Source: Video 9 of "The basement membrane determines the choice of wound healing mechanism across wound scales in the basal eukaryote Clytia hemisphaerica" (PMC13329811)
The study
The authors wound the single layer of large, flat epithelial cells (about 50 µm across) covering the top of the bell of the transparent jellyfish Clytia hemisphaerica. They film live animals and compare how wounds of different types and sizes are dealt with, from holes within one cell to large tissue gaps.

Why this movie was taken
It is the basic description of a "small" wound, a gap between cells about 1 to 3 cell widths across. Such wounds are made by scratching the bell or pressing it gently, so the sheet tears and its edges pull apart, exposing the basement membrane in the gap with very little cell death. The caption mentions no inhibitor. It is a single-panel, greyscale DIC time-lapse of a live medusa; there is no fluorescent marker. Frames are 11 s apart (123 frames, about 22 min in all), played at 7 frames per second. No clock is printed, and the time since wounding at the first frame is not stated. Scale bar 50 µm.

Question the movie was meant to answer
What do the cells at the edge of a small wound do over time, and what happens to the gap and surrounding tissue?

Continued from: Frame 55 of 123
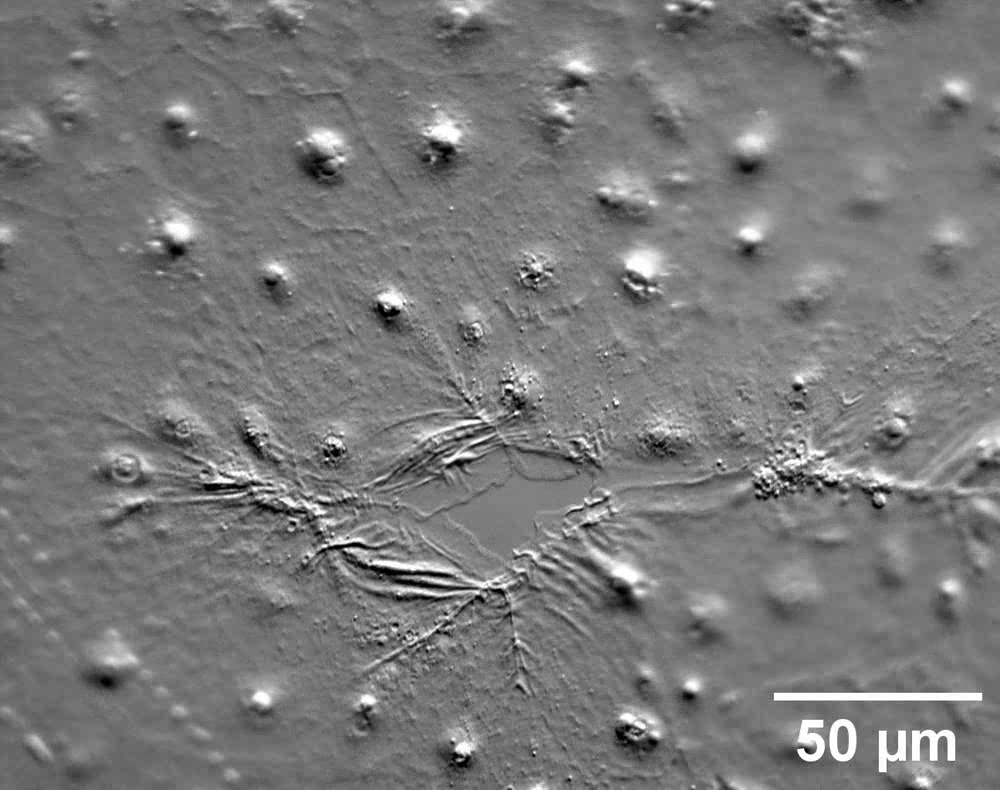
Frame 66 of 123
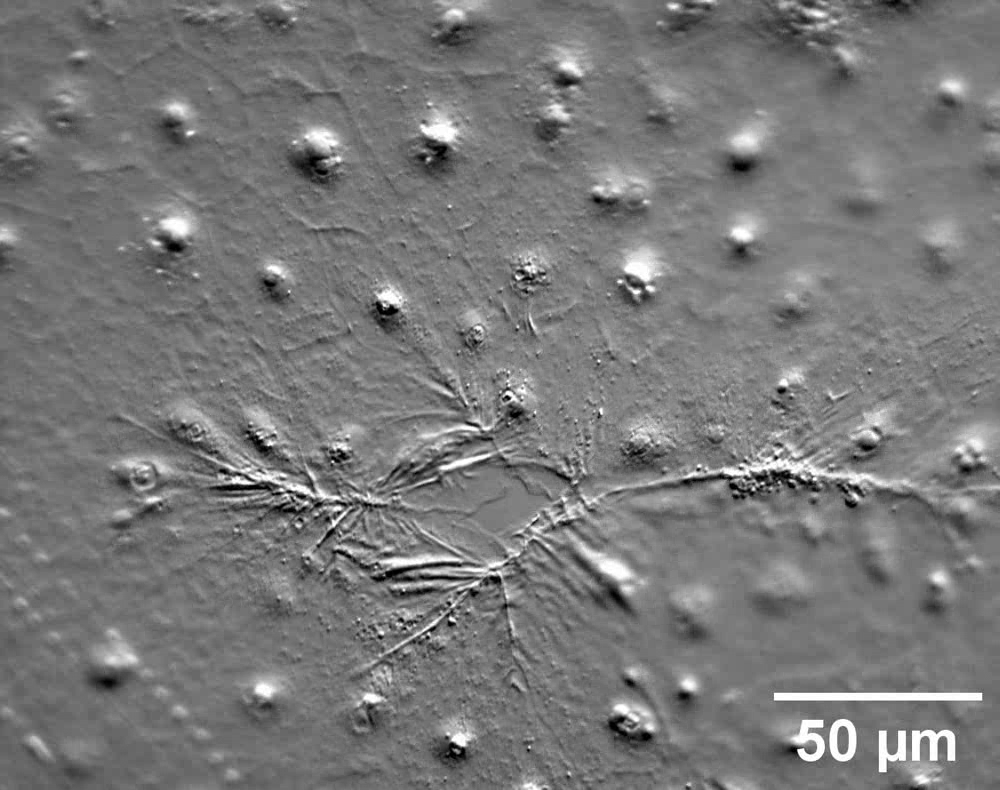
The cells are now gathering the margin along the wound's length while their thin veils finish covering the matrix. Over 121 s, the lower right margin, between the notch and the right corner of the hole, shortens from about 34 to 28 µm, and the upper ridge shortens less. Cells at opposite ends converge at nearly 5 µm per minute, as fast as at any time so far: nuclei beside the right seam slide 4–6 µm inward and the leftmost about 4 µm, while distant upper nuclei move about 2 µm or less. In other *Clytia* wounds closed by crawling, seams contract along the wound's length almost as soon as lamellipodia zip together, and blebbistatin abolishes this (PMC5735930). An actomyosin contraction added to crawling, rather than a purse string replacing it, therefore probably acts here, though unlabelled DIC cannot exclude lamellipodial traction bunching slack membrane.

The upper right pucker descends onto the lower margin, and the gap and overlapping veils along the right arm collapse into one raised seam, with debris squeezed along it. The left arm gathers similarly toward a single focus. Veils from opposite margins now leave only a small patch of bare matrix, about 20 µm long. Whether junctions have reformed remains unresolved.

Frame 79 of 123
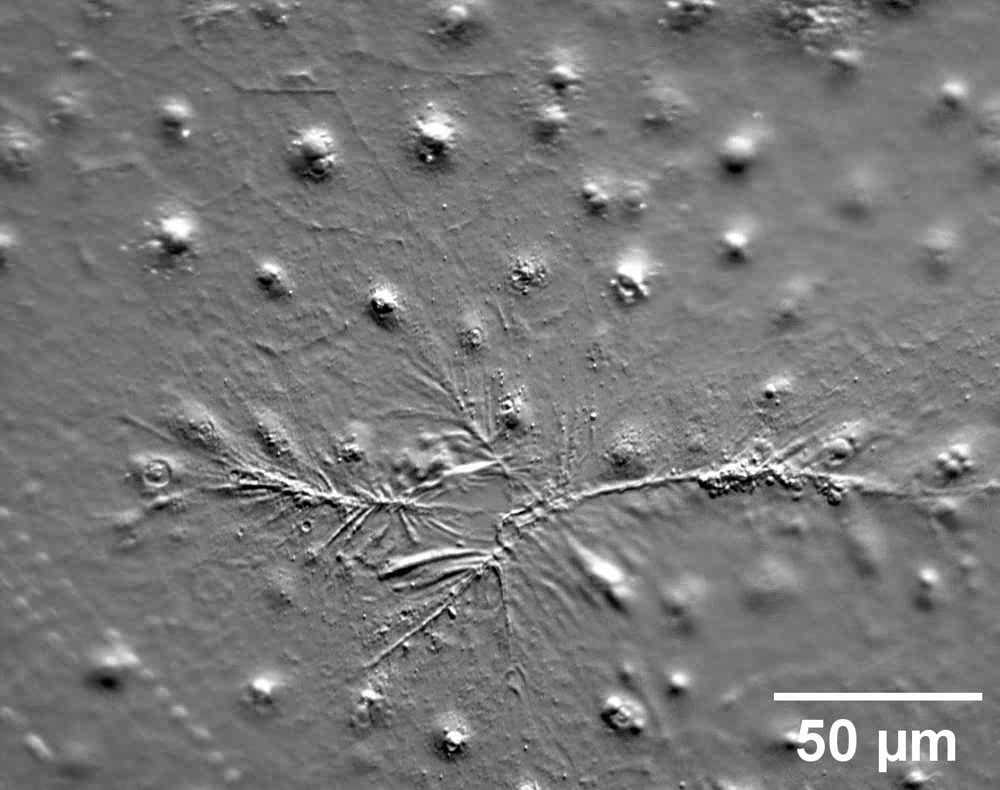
The cells are mainly gathering the wound shut along its length, while their lamellipodia finish covering the matrix. The veil edges that outlined the last bare patch meet for the most part within about the first minute and a half of this interval, some 13–14 min into filming, and only a small smooth area remains, too featureless to tell matrix from an overlying veil.

The ridges behind the veils keep closing in. Over 143 s the lower right margin shortens by about a fifth, to roughly 23 µm, as the lower pucker rises about 3 µm and the right-hand seam slides inward. Debris and nuclei beside that seam travel 4–6 µm toward the hole, left-end nuclei 2–4 µm, and distant upper nuclei 1–2 µm or less. The ends keep approaching, if more slowly, in the minute after the veils meet. This is hard to explain by lamellipodial advance alone and fits the myosin-dependent seam contraction known in *Clytia* (PMC5735930), although traction by overlapped veils or re-expanding neighbours could contribute.

Short folds now cross the left seam and fan out beside the debris, suggesting that the gathered cells are buckling. New junctions still cannot be seen.

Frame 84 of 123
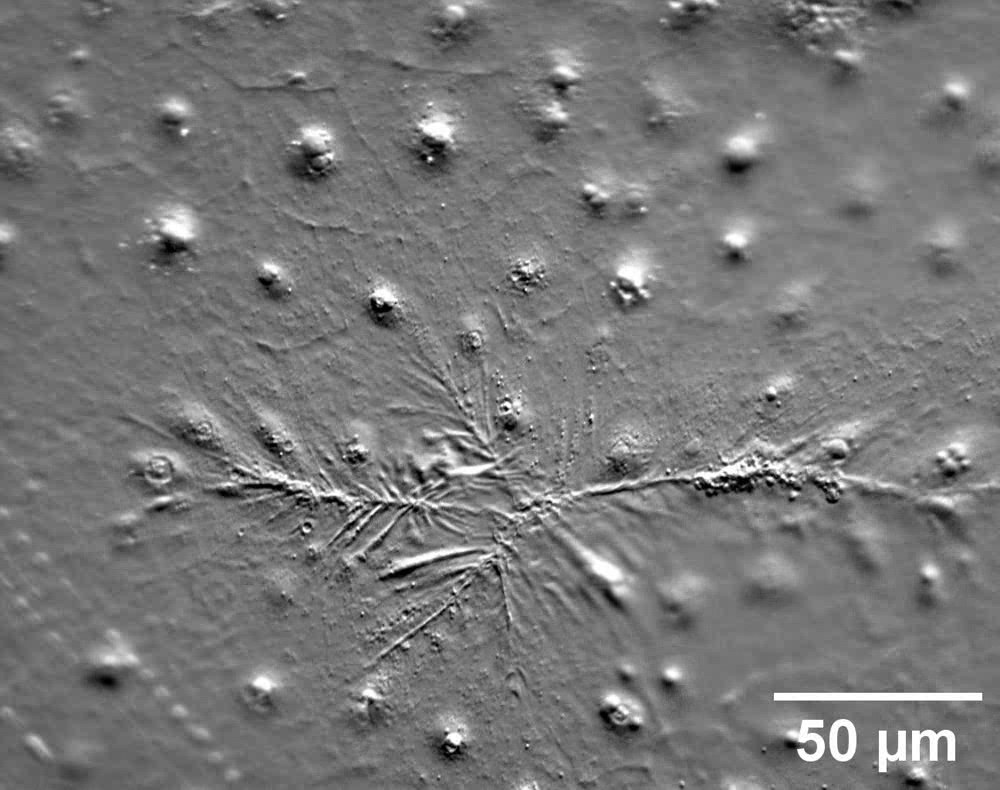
The cells have probably closed the last bare patch, and the sheet over it is starting to crumple. The small smooth area between the opposing margins, which I could not assign to matrix or veil, loses its crisp lower corner within about half a minute and fills with fine wrinkles continuous with the folds around it. Wrinkling implies a thin cell layer being compressed, so overlapping lamellipodia now probably span the gap, although a junction is still not visible.

Gathering along the wound almost stops as the patch disappears: the two ends approach by less than about 1 µm in 55 s, where before they approached at 3 µm per minute or more. Nuclei beside the left seam and debris on the right seam each slide inward by about 1 µm at most, and most distant nuclei stay put. The lower margin beside the former hole changes from a stepped edge to a straighter diagonal ridge, while its pucker hardly rises. This fits residual actomyosin contraction at the old margin drawing covered tissue together, but traction between overlapping veils could also wrinkle it.

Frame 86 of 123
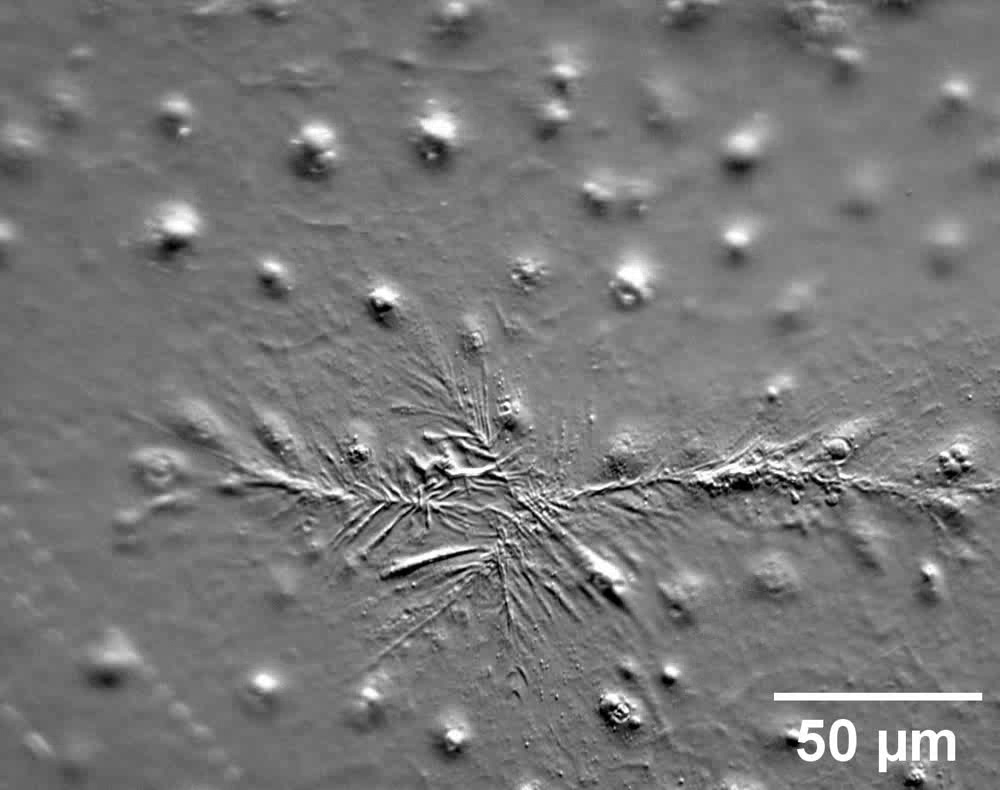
The closed wound holds its shape over these 22 s, with its cells still gathered and buckled but no measurable further convergence. The upper and lower puckers, the debris along the right seam and the nuclei beside both seams stay in place to within about 1 µm. The crumpling has therefore not sprung back, and any remaining contraction is too slow to register in this time.

The focal plane shifted between these moments, so the folds' sharper, more numerous appearance does not show new contraction. It does help with the former bare patch: its wrinkles, and those running from it into the lower right sheet, remain visible at the new focus. They are therefore probably real relief in a thin covering layer, which supports my view that lamellipodia span the gap. The thickest folds and the diagonal ridge stay visible through the shift, as expected if excess membrane has buckled out of the sheet's plane. A new junction is still not resolved.

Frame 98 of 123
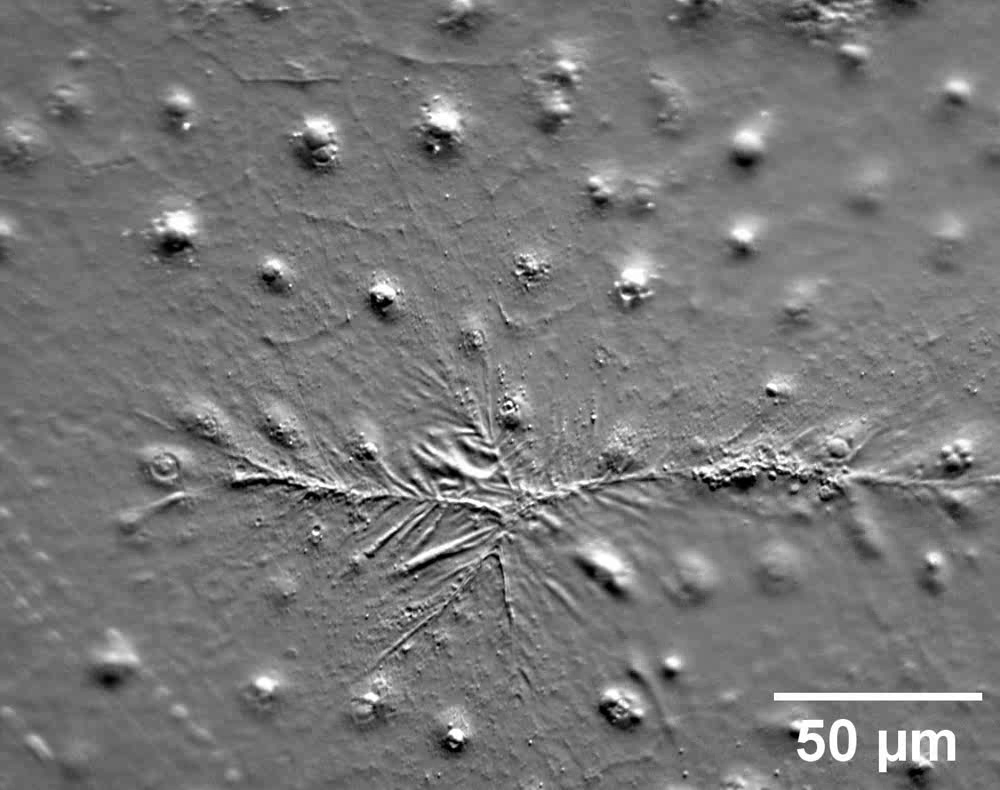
The cells have stopped converging and are now consolidating the closed wound, with opposing margins aligned along one seam. Over 132 s the left arm becomes a narrow, granule-studded ridge that runs through the former hole into the right arm. The seam probably marks where the margins are joining, but DIC cannot show whether new junctions have formed.

The gathered membrane is starting to rearrange. Over the former hole, short, jagged folds give way to fewer, rounder, nearly parallel undulations, and this continues after focus settles, so it is probably real. The thin covering layer may be redistributing its slack as compression eases or cortical actin remodels. Nuclei by the left arm move 1–2 µm inward, but those along the right arm move about 1 µm the same way, so most of this is a shared shift, and the distance between the wound's ends changes by no more than about 2 µm. Distant upper nuclei begin to retreat, by about 1.5–2 µm, while lower right nuclei move 2–4 µm toward the seam. Such one-way movement probably includes a shift of the bell as well as any recoil.

The lower right diagonal ridge fades to a rounded mound, so part of what I called buckled membrane was probably a cell body. Focus also softens the wrinkles there.

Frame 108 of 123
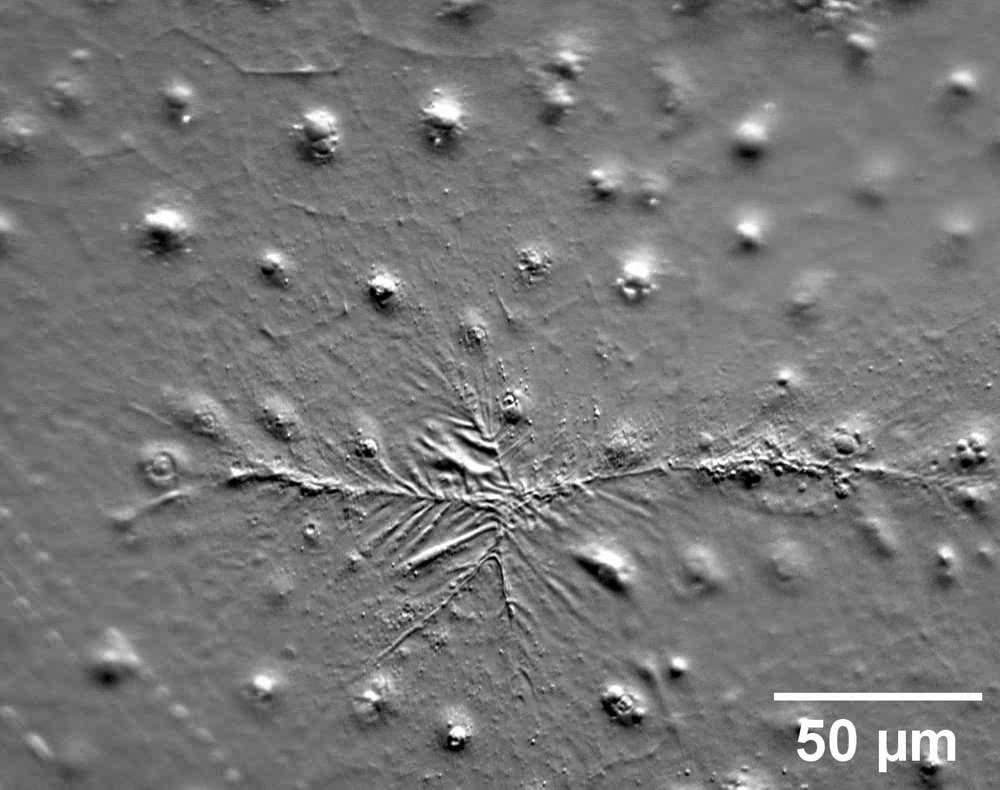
The cells hold the wound shut as the lengthwise gathering reverses. Over 110 s, nuclei right of the former hole drift steadily outward along the seam, by about 1 µm beside the debris and 2–3 µm farther along, while nuclei at the left end move outward the other way by about 1 µm. The ends of the wound therefore separate by 3–4 µm, which a rigid shift of the bell would not produce. Many upper nuclei also move roughly 2 µm away, and lower left nuclei barely move; this part could include bell movement. The gathered margin is probably relaxing as contraction falls. In other *Clytia* wounds, relaxation regularly follows seam contraction (PMC5735930).

The seam does not reopen, and the folds over the former hole remain. The opposing margins are thus probably attached firmly enough to carry tension, though new junctions remain unseen.

Along the right arm the debris becomes a flatter, narrower band, and a thin curved edge persists beneath it on the lower side. A marginal cell may be spreading past the debris or beginning to clear it, but changing focus may have exposed an existing edge.

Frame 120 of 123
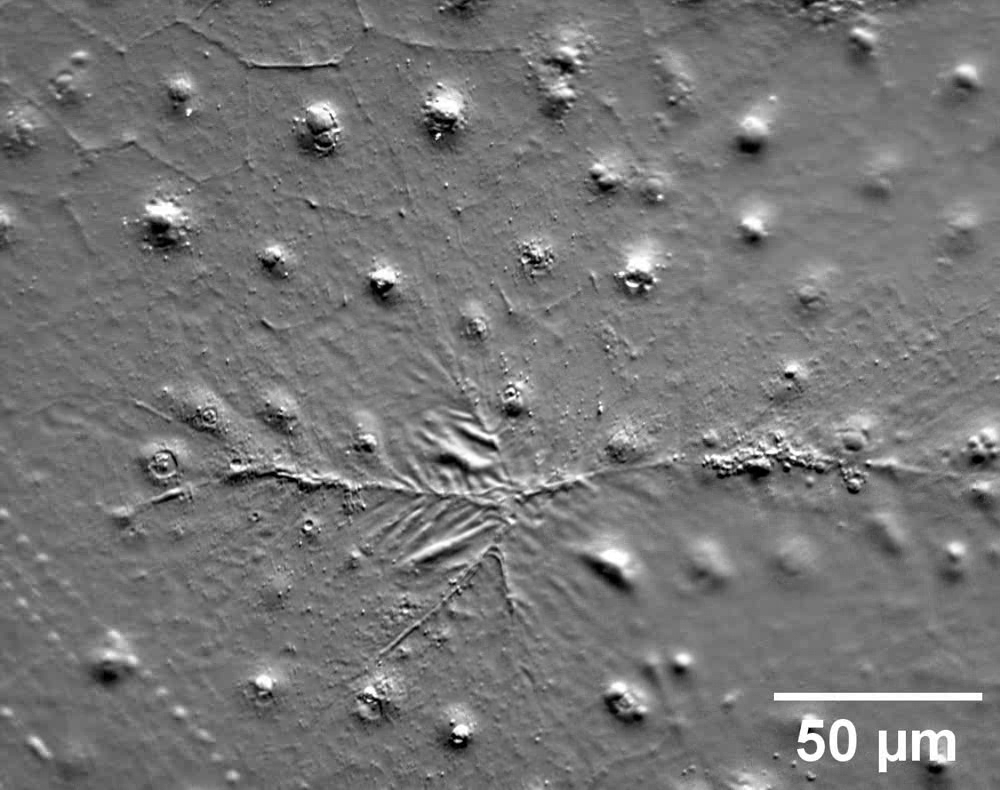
The closed wound keeps easing, but more slowly: its cells are giving back some of the gathering along the seam without reopening it. Over 132 s, nuclei beside and beyond the debris slide another 1–2 µm outward, while those nearest the former hole on that side move about 1 µm or less and left-end nuclei hardly move lengthwise. The ends of the wound separate by a further 1.5–2 µm. Above the hole, near nuclei retreat by almost 2 µm and most of those farther back by 1.5–2 µm. A sheet whose stretched marginal cells alone were shortening would show a steeper fall with distance, so much of this retreat could be a slight bell shift, with relaxation along the seam added.

The fine wrinkles fanning into the lower right sheet fade and the folds over the hole become fewer and softer, probably as slack is taken up, though focus exaggerates this. Intact polygonal junctions sharpen far from the wound, but the seam still shows only a ridge. The debris remains on it as a granular clump. The curved edge beneath is gone, so my suggestion of a cell spreading there is unsupported.

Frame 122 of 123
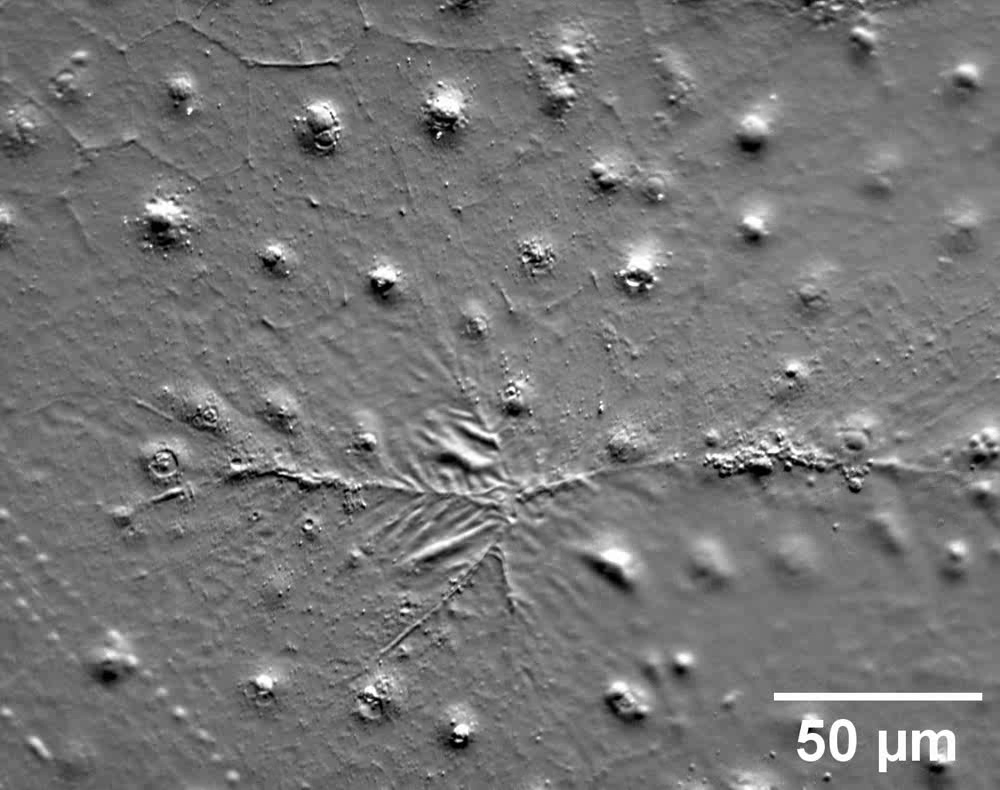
The closed wound shows no measurable change over these 22 s. Nuclei, both puckers, the folds over the former hole and the debris on the right arm keep their places to within about 1 µm. The outward easing I described was only 1–2 µm in over two minutes, so it would barely register here, and I cannot tell whether it has stopped.

The sheet therefore ends the movie covered but not yet restored. The cells shut the gap within about 15 minutes of filming by lamellipodial crawling plus gathering of the margin, probably by actomyosin, without obvious cell loss, and the seam has held while its surroundings relaxed. Residual folds suggest that the marginal cells still carry slack membrane. The ridge, unlike the polygonal junctions visible farther away, gives no sign of a mature cell–cell boundary, so junction repair and debris clearance probably take longer than this recording.

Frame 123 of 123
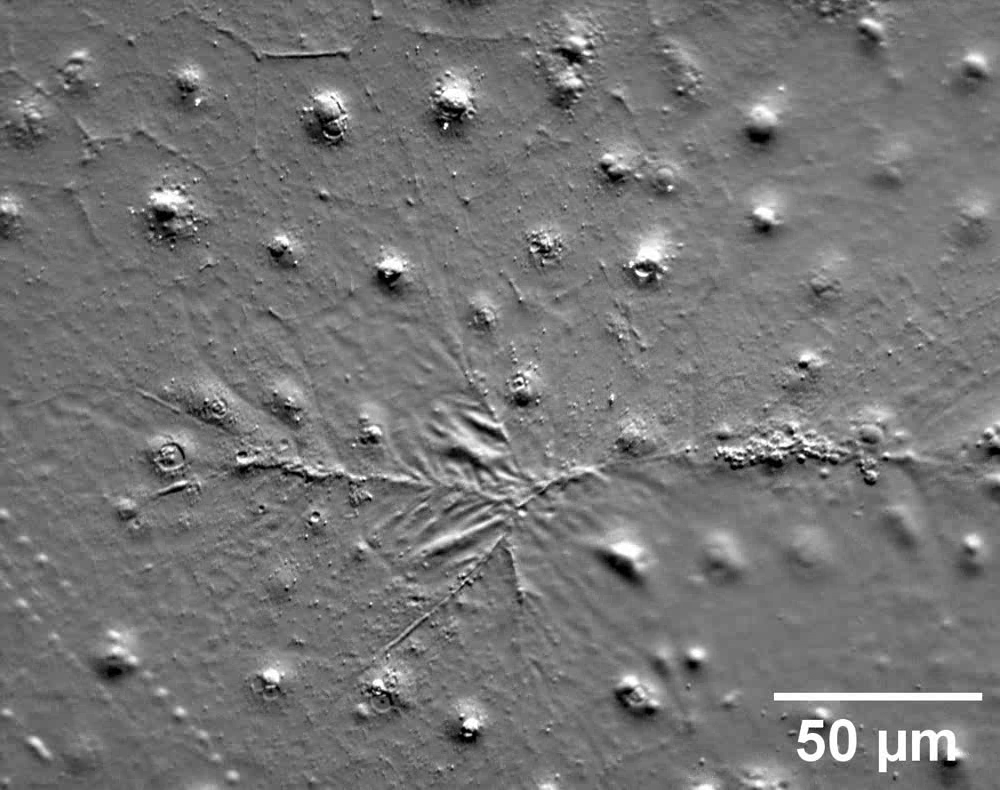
The whole sheet shifts together, probably because the live bell moves beneath the objective, with no sign of a new closure step. In 11 s, nuclei above, below and beside the seam, distant junctions and debris nearly all slide about 2–3 µm in the same diagonal direction. Wound pulling would instead draw opposite sides toward each other. A beaded row of specks at lower left stays put, so it probably lies outside this cell layer, and camera drift is unlikely.

The shift is slightly uneven: nuclei at the far right and top move roughly 1 µm more than those at far left and bottom, which could reflect bell tilt or slight stretch. A similar movement may therefore account for more of the easing I attributed to elastic recoil than I allowed.

The seam rides along without opening and its folds keep their pattern, so the closed wound moves as part of the sheet. Their finer relief, and that of the lower right wrinkles, is probably focus. No mature junction is visible along the seam.

